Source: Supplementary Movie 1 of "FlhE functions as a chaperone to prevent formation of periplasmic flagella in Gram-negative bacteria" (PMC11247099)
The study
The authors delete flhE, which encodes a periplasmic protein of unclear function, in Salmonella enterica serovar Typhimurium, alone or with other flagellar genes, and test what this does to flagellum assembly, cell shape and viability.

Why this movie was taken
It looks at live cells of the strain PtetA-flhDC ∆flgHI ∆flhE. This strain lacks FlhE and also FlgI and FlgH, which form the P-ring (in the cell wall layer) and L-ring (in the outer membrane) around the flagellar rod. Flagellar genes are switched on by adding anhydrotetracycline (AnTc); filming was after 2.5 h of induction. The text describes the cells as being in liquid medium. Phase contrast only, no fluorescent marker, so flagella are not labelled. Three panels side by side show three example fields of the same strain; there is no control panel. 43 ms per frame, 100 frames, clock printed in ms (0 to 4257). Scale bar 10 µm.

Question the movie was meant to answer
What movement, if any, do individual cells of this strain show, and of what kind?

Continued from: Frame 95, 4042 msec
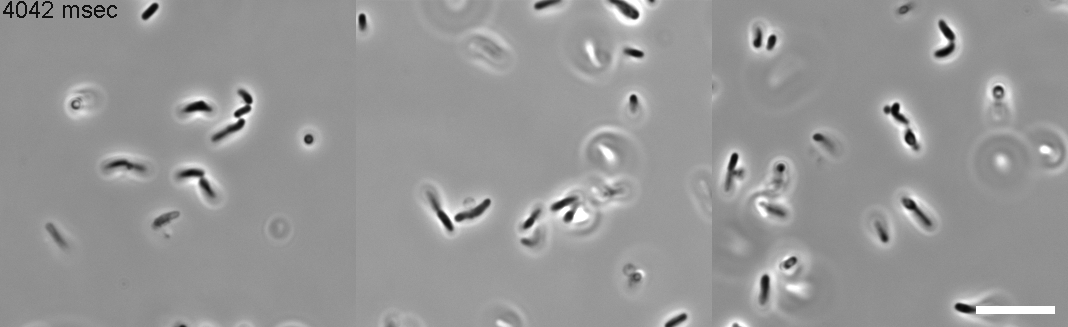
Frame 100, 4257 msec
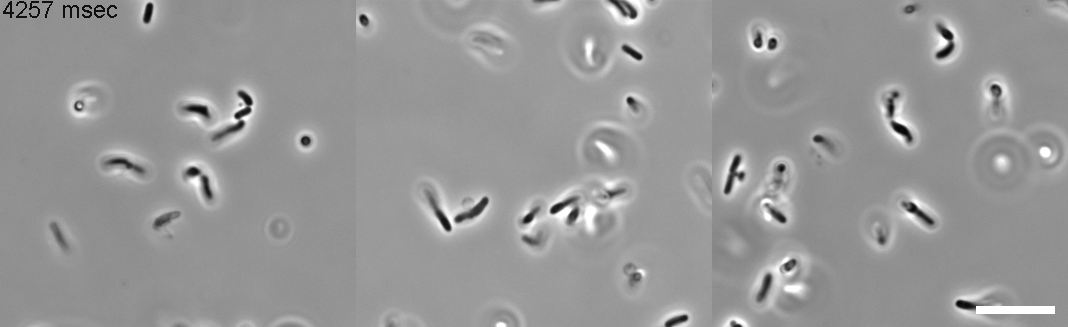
Torque is still turning a subset of these cells when the movie ends. The left-field pair goes from an L (4042 ms) to nearly straight, points one half end-on at 4128 ms, straightens again and regains an apex on its original side by 4257 ms, with its centre moving only about 1 µm. Reorientation this fast is well beyond Brownian rotation, and a pair that turns so hard yet stays in place is probably attached to the glass.

In the right-field pair, the knob swings from beside the upper member into line with it by 4171 ms, then slightly to the other side as that member leaves focus. It stays attached and rounded throughout, which favours a real bent or bulged pole. The lower member's apparent bulge becomes a curved rod, so that was foreshortening. The hooked ends circle as the whole body rolls, much as in swimming Leptospira (PMC7225975).

Over 4.3 s, some cells turn vigorously, and most only rock or drift. The kinked cell travelled in an arc while it could be followed, and the right-field pair has gone about 14 µm net, knobbed end first. Motors turning flagella confined to the periplasm would explain this, but unlabelled cells without a control cannot exclude external filaments.

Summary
AnTc switches on flhDC, so these Salmonella make flagellar parts, but without FlgI and FlgH they lack the rings that normally give the rod a way out through the cell wall and outer membrane. A subset of cells is under sustained torque, and three cells or pairs show three kinds of movement. The left-field pair flips and folds in bursts about a fixed spot, its centre staying within about 1 µm, so it is probably attached to the glass. The kinked middle-field cell rolls about its direction of travel at about two turns per second, its bend of 100–110° unchanged, and covers about 27 µm along nearly three-quarters of a circle some 5 µm in radius by 3182 ms; I lose it after 3440 ms. The right-field pair rolls about its long axis as one corkscrew-shaped body, in the same sequence of poses each time, about once a second at first and 1.4 times a second at the end. It travels about 18 µm along a smooth curve (14 µm net), with its knobbed pole leading. Most neighbours only rock or drift, and some may be stuck to the glass.

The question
Largely answered. Some cells actively rotate their bodies, far too fast and steadily for Brownian rotation, while most do not. The rotation can be on the spot (left pair; 2537–2623, 3053–3182 and 4042–4257 ms) or coupled to travel: about 9 µm/s for the kinked cell and 3–5 µm/s for the right pair (0, 1075, 2236, 3182 and 4257 ms). Both are slower than Salmonella with external flagella (20–30 µm/s; PMC7225975). The right pair's circling hooked ends and rolling body resemble Leptospira, which swims with flagella in its periplasm (PMC7225975). Nearby rods shift only about 1–3 µm, which argues against flow, less strongly if they are attached. Motor-driven flagella trapped in the periplasm would explain this, but without labels or a control, the movie cannot show their location or FlhE's role.

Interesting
1. Rolling and travel share roughly one axis. In the kinked cell, the line about which successive flat poses mirror each other mostly stays within about 20° of its path, and each full turn carries it 4–5 µm; the right pair advances about 4 µm per turn. A rotating bent body might generate the thrust, or short external filaments might push. I am confident of the coupling, not of the cause. Test: track in 3D, comparing ∆flgHI, fliC and motA mutants, with labelled filaments and cryo-electron tomography.

2. Both travellers curve the same way. E. coli with external flagella swims in circles next to surfaces (PMC4438609), so drag from nearby glass on a rolling body could bend their paths, but two cells could also agree by chance or because of their shapes. Confidence is low. Test: film far from glass and compare curvature with distance from it.

3. The left-field pair turns hard but stays put, and its halves lie near full length at angles from about 70° to 155°, sometimes one or two frames apart, so its neck is probably flexible. It may be a late-dividing pair held at one point, with each half driven separately. Confidence is moderate for the hinge, low for the drive. Test: membrane dye to show the septum, and block motors with the proton uncoupler CCCP.

4. The right-field pair carries a rounded knob at its leading pole, which stands clear of the body once per roll (about 301, 1462, 2451, 3268 and 3956 ms). It is part of that pole, perhaps a bulge where the wall is weakened or a sharply bent tip. Confidence is high that it is real, low on its cause. Test: label membrane, cell wall and flagellin, and follow knobbed cells for lysis.

